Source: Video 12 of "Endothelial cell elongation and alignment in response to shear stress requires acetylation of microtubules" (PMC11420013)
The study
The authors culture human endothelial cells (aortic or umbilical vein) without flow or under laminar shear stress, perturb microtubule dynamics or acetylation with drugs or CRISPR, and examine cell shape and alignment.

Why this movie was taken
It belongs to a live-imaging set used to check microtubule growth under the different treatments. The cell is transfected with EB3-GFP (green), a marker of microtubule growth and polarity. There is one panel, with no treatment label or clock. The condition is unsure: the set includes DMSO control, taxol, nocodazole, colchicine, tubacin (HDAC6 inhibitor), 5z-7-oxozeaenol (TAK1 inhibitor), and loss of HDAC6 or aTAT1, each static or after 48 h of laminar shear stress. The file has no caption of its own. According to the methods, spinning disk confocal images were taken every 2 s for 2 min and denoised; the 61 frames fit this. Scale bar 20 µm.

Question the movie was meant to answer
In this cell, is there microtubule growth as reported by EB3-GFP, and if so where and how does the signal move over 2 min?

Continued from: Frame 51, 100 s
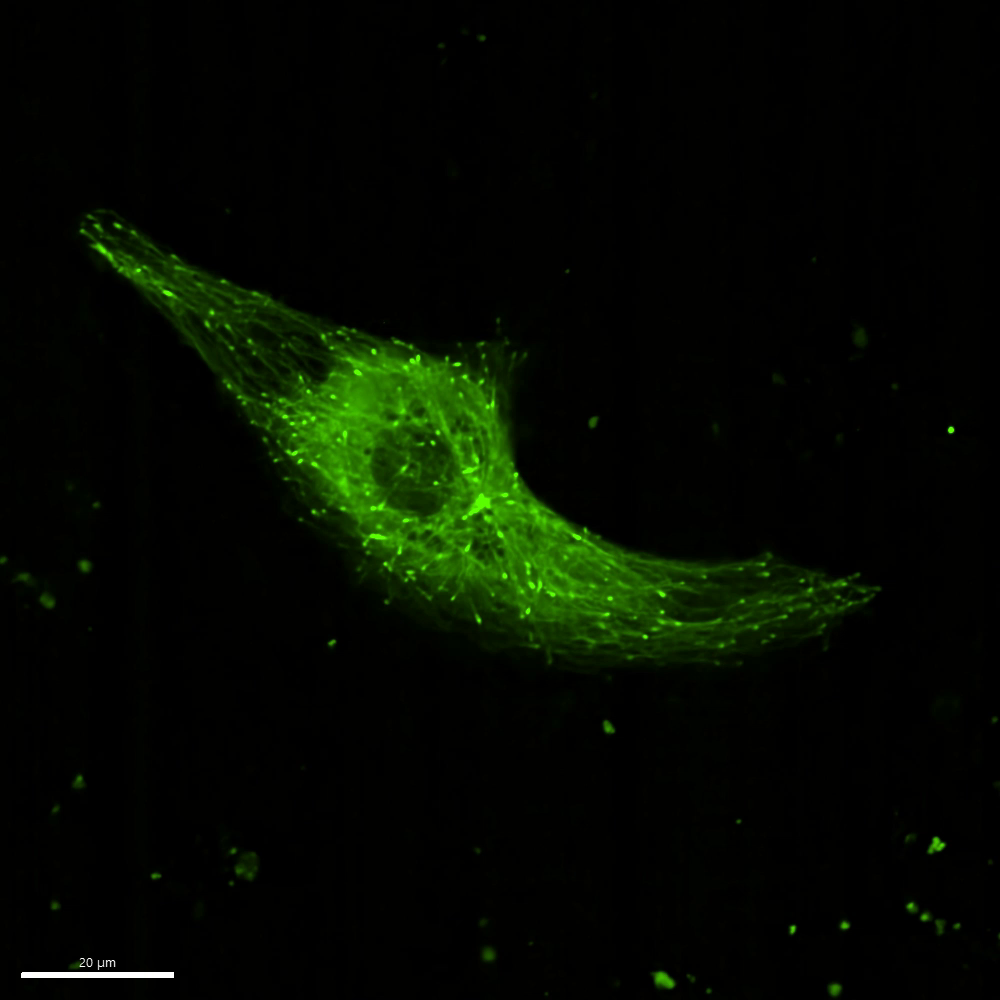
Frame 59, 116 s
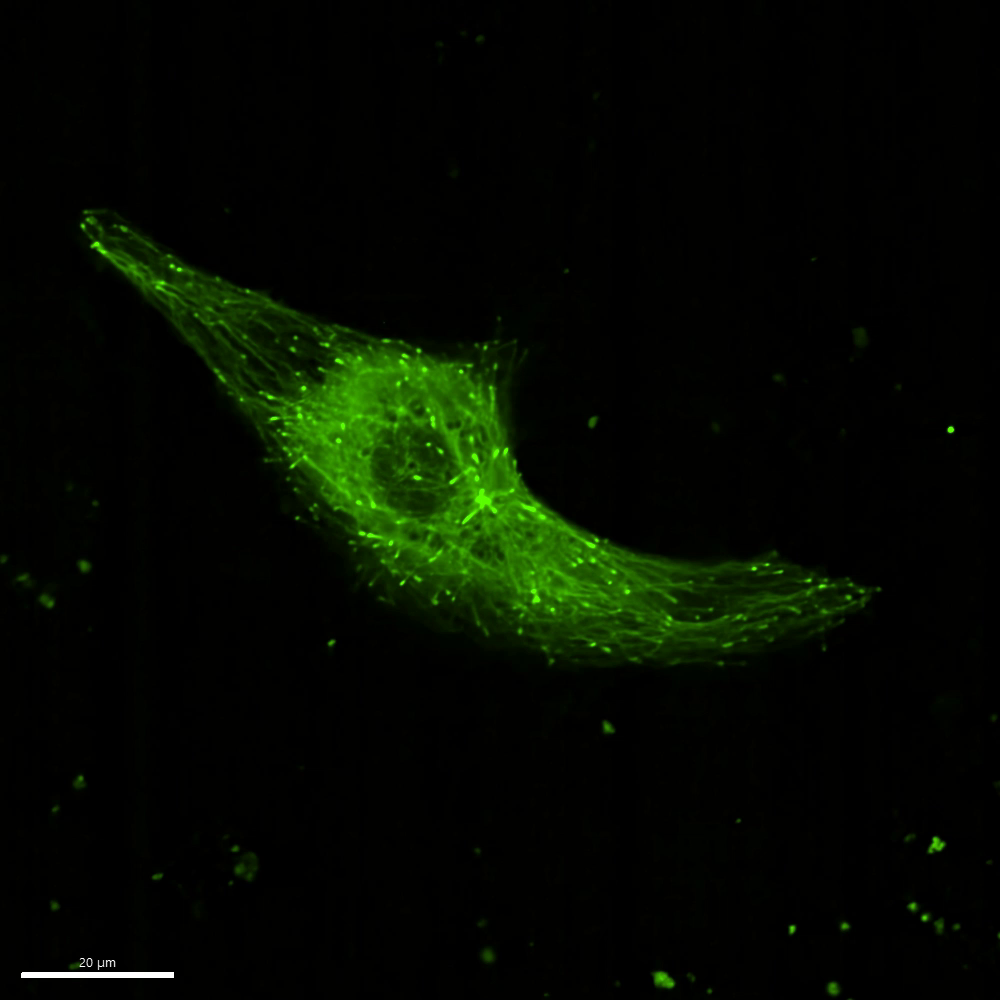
Plus ends keep leaving the centrosome and can be followed well out. One cap that left the focus at about 65-70 s is now among the rod-like caps between it and the side protrusion, and advances about 2 µm more along its spoke between 100 and 116 s, at 0.13 µm/s. On the opposite side of the focus, the ray beneath the nucleus also keeps lengthening, to more than 4 µm. On the concave edge, a cap slides about 1.7 µm along the boundary toward the side protrusion, so growth at the cortex continues there instead of ending.

Toward the lower margin, a cap on the spoke watched at 100 s is about 2 µm farther out by 116 s, if it is the same one. The tip would then have resumed growth after a near standstill.

The patch below the nucleus stretches out and breaks into a row of smaller spots by 116 s, as expected of several clustered growing ends. Over the upper nucleus, a few caps still move toward the centrosome.

Inside the side protrusion, comets climb by 1-2 µm while the outer ends remain near its edge, and both arms keep their length. Active tip growth therefore continues without visible cell extension.

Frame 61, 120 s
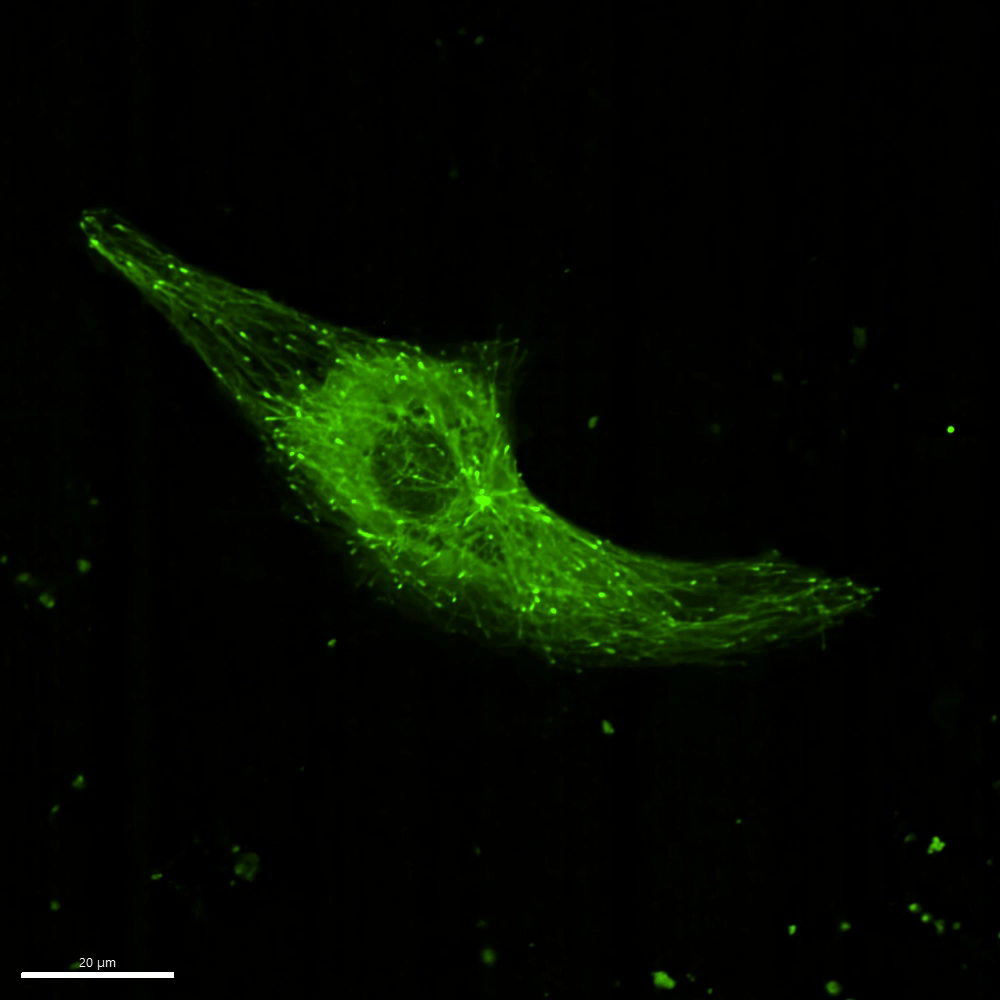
Plus ends are still growing when the recording ends, at the same slow pace as at the start. The EB3 ray pointing away from the side protrusion is a thick rod at 116 s, seems to lengthen slightly at 118 s, and is much dimmer by 120 s. Of the paired rods facing the protrusion, one fades while the other moves on about 0.4 µm, which supports their reading as outgrowing tips with independent fates. Nuclear filaments sharpen as the rays fade, so focus may contribute. A cap over the nucleus seems to hold its place while the filament behind it, leading toward the centrosome, becomes clearer, but 4 s is too short to tell a pause from slow growth.

Along the lower margin and in both arms, caps step forward again. Over 2 min, this cell shows persistent, mainly radial growth at a median of about 0.08 µm/s, often in runs of tens of seconds, with pausing at edges, a few inward-moving tips over the nucleus and no visible cell extension. Loss of HDAC6 therefore did not abolish tip growth here. The comets are about four times slower than in the set's static control cell if the frame intervals match, but one cell of each cannot show that the knockout is the cause.

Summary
This endothelial cell keeps its shape while renewing its microtubules from within, slowly. Tubulin adds at plus ends, EB3 binds each fresh cap, and the cap disappears when growth stops or the lattice matures. At 0 s the array radiates from a focus beside the nucleus, probably the centrosome, and runs in parallel along both arms. From 0 to 120 s, comets move steadily through a nearly fixed network: the moving ones advance at a median of about 0.08 µm/s with no slowing, and roughly 80-85% head away from the centrosome. Many run for tens of seconds. One crosses about 10 µm over the nucleus between about 0 and 105 s, and another leaves the centrosome at about 65 s and is 6.5 µm out toward the side protrusion by 120 s. Short spurts reach about 0.2 µm/s (82-92 s). Other ends pause, near the protrusion's edge or, for the first 20 s, at the upper nuclear border. A few caps run inward across the upper nucleus from 68 s. The arms do not lengthen, so growth is probably balanced by pausing and by shrinkage, which EB3 does not mark.

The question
Yes, microtubule growth is present throughout the cell. In the set's labelled overview this recording is the HDAC6-knockout cell without flow. EB3 comets start at the centrosome and elsewhere, pass over the nucleus and toward the lower margin, run along both arms and climb into the side protrusion (50-110 s). Direction is mainly outward, with a small inward minority. The speed, about 0.08 µm/s, is some four times lower than in the static control cell of the same set (about 0.3-0.4 µm/s) if both were filmed at 2 s intervals, and below the roughly 0.3 µm/s cited for endothelium (PMC6698575). HDAC6 loss therefore did not stop tip growth here, but with one cell of each it cannot be called the cause of the slow pace; clone, EB3-GFP level or temperature could differ. A nocodazole-treated cell of the set also has slow comets (about 0.06-0.07 µm/s) on an intact radial array, so such a picture alone would not identify the treatment.

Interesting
1. The centrosomal EB3 rosette opens and closes repeatedly (18, 34, 78, 86 s). Focus changes alter its outline, but several rays can be followed outward (10-42 s, 64-120 s), so confidence in real outgrowth is moderate to high. Whether these are new or regrowing microtubules is unknown. Fast volumetric imaging with a γ-tubulin or centrin marker would separate these.

2. Tips meeting the concave edge lose their caps there (88-94 and 98-100 s), while other caps creep along that edge toward the side protrusion (80-120 s). The cortex may stop some tips and guide others. Confidence is moderate for the events and low for the cause. Imaging EB3 with a lattice marker and CLASP, before and after CLASP depletion, would test capture and reveal shrinkage.

3. Slow growth in an HDAC6-null cell may reflect an over-acetylated lattice, another HDAC6 target, or simply cell-to-cell variation; confidence in any link is low. Tracking many control, knockout and HDAC6-rescued cells at a matched interval, temperature and EB3-GFP level would test it.

4. Caps moving toward the centrosome over the upper nucleus (68-120 s) suggest non-centrosomal or bent-back microtubules; confidence is moderate for the direction. A Golgi or CAMSAP2 marker would show where their minus ends lie.

